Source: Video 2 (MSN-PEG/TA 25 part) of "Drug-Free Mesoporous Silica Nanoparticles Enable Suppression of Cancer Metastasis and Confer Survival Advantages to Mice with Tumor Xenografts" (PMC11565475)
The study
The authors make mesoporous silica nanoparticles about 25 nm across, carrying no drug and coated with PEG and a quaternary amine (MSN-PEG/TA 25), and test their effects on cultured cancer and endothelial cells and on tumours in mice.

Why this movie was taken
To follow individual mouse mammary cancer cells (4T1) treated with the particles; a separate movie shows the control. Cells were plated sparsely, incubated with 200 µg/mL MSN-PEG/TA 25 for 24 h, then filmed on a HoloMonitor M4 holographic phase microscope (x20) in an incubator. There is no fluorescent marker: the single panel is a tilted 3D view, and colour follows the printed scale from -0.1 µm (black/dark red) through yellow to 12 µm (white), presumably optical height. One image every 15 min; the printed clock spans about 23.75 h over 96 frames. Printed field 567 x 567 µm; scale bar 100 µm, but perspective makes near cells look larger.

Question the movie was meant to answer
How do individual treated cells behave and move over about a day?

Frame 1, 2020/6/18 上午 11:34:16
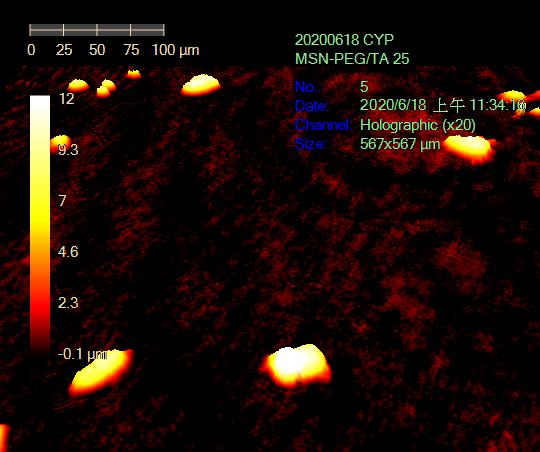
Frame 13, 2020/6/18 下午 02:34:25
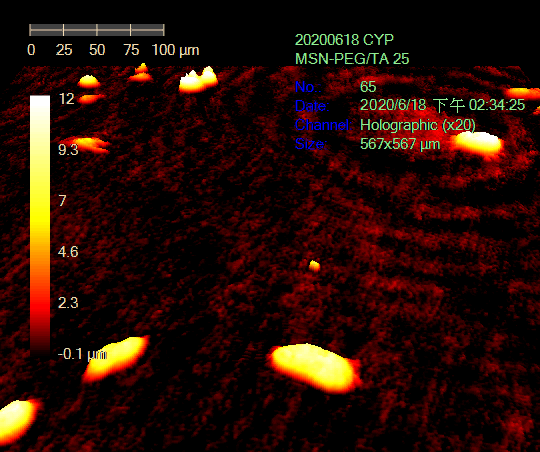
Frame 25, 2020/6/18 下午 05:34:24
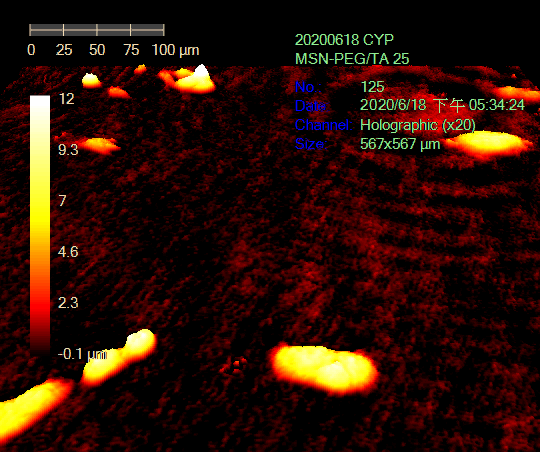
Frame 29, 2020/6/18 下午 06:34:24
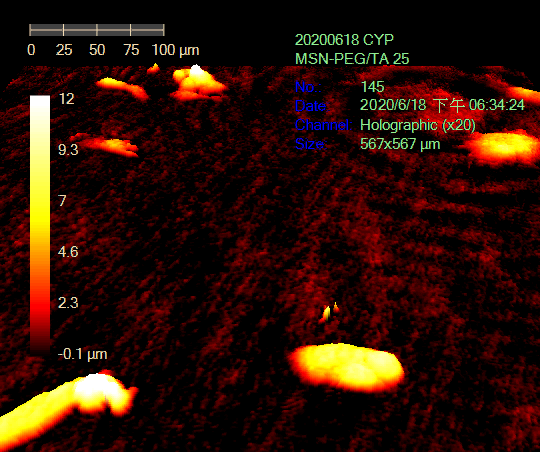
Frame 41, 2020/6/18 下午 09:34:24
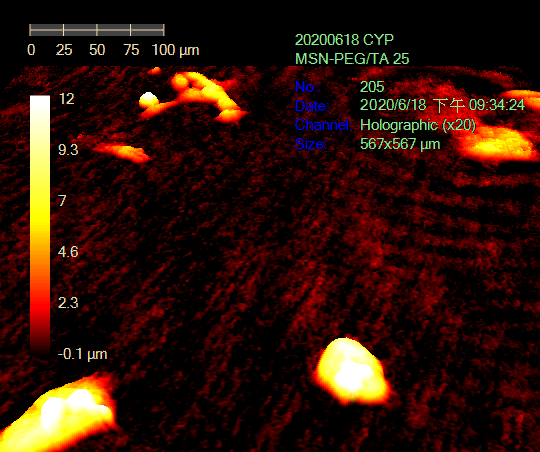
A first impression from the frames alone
Colony-wide rounding recurs every 8-10 h, in step with mass doubling, as if sister cells divide nearly synchronously. Seen: the body is tall and two-lobed at the start, then spreads. It gathers into a tall lobed mass at about frames 30-37, re-spreads, and gathers again at about frames 69-77. These tall states are roughly 8-10 h apart. Visible units rise from two lobes to three mounds to at least five lobes. My earlier notes put the rise in summed phase signal at about fourfold over nearly 21 h, close to two doublings. Inference: the opening lobes may be newly divided sisters, and the two later contractions may be successive near-synchronous division rounds in one clone, with a cycle near 10 h. That would mean this treated clone is cycling quickly rather than arrested. Alternatively, the colony contracts periodically without dividing. Overlap and saturation hide any daughters, and perspective makes the growth factor approximate.

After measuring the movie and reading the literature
Particle-treated tumour cluster divides in two waves
One small cluster of nanoparticle-treated mouse breast cancer cells pulled together twice, about ten hours apart, and in the second episode at least two cells visibly rounded and split within about an hour; untreated cells can also divide in step, so this looks like ordinary fast growth.

The decisive test, counting nuclei across each compaction, cannot be run on this unlabelled, tilted movie, so the doubling of cell number is untested. What can be checked is the shape, the timing and the visible splits in one cluster.

The shape change is real. The footprint shrinks by 44% after frame 29 and by 34% after frame 66, and pixels at the height ceiling go from none to 0.49 and 0.41. Onsets are 9.25 h apart and peaks 10.25 h apart; autocorrelation peaks at 10.0 h. That is one interval in one cluster chosen for looking periodic. Of four regions tested, only this one passes (p = 0.005, uncorrected).

The gathering begins in single cells. In the second wave at least two doublets appear among four or five domains: a dome at frame 67 that gains a cleft by 68-69, and a left-hand doublet at 70-71. In the first wave only one probable split is seen among about three domains. The same views catch unambiguous divisions elsewhere: one ball to two in the neighbouring colony, and two control cells rounding together and becoming four. In the spread periods, frames 12-29 and 54-66, no pixel reaches the ceiling, which fits clustered rather than scattered rounding.

Summed height rises 4.2-4.3-fold in 21 h, a mean doubling of about 10 h. Separate intervals vary from 8.3 to 12.6 h, so the match to wave spacing is approximate.

I read the second compaction as division-driven (about 85%), the first as probably so (70%), and near-synchronous division of most cells in both waves as more likely than not (55%). Against it: onsets spread over an hour or more, tall states last 4-5 h, a tall mound lingers to frame 52, and the neighbouring colony divides almost continuously late on. Contraction or slow respreading must contribute.

The opening two lobes need not be newborn sisters: front control objects also start tall and flatten. Handling is a likely but unproven cause.

No particle effect is shown. Paired synchronous division occurs in the control, whose possible second wave is not significant (p = 0.15), and control growth was not measured. The paper uses these movies only for tracks and reports viability near control. Correlated cycle lengths in sisters and cousins are established, and division timing on this instrument is published for melanoma. What remains new is a single instance, of low interest.

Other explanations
1. Collective contraction without division as the main driver: about 12% for wave 2, 25% for wave 1. For: compaction outlasts rounding, and most daughters are hidden. Against: clefted doublets in wave 2; signal growth, though growth alone does not prove division.

2. Dish-wide cue such as handling or temperature, about 10-15% as a contributor to wave 1. For: the lower-left treated colony rounds at frames 28-36 and control divisions fall in frames 21-32. Against: later phases differ; the treated top region peaks at 16 and 52.

3. Chance coincidence of a few unsynchronised divisions: not excluded, about 20% for one wave. Without cell counts no chance test can be run. The two empty spread periods count against it.

4. Display or perspective artefact, under 3%: colony row moves little (about 336-375) and the growth figure survives all tested horizons.

5. Merging with neighbours, under 5%: no joining seen in the viewed frames; debris passes at frames 24-33.

6. Particle effect on cycling: untested. One field per condition, no control growth rate measured.

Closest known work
Nearest: PMC7018508 (opened). Neuroblastoma and mouse ES lineage trees: cycle lengths similar in sisters and correlated to second cousins. Same: explains loosely synchronous waves in a small clone. Differs: tracked lineages, other cells, no particles. Left as new: only an instance in one particle-treated 4T1 cluster.

PMC8167853 (opened): HoloMonitor M4 division tracking and generation trees in A375 melanoma, doubling 14.7 h control, 20.1 h treated. Same instrument and readout; no colony compaction described in the passages read.

PMC8870653 (opened): holographic dry mass over 24 h as nanoparticle toxicity readout; other cells and organic particles.

PMC11391819 (opened) and PMC3404045 (opened): 4T1 biology; no in-vitro doubling time in the passages found.

PMC13473582 (abstract only): cell-cycle synchronization in single-cell-derived stromal colonies; human cells, no particles.

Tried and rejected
Perspective from background speckle width: failed (non-monotonic with row), so a range of horizons was used. Reference-cell search to convert signal to cell number: no usable calibration. High-pass boundary images: did not resolve cell counts. Searches for a 4T1 cycle length: no usable number. Dish-wide clock: not supported after the first wave. Periodicity as a general property: significant only in the chosen cluster, 1 of 4 regions. Not run: control growth rate, and a chance test for synchrony, which needs cell counts.

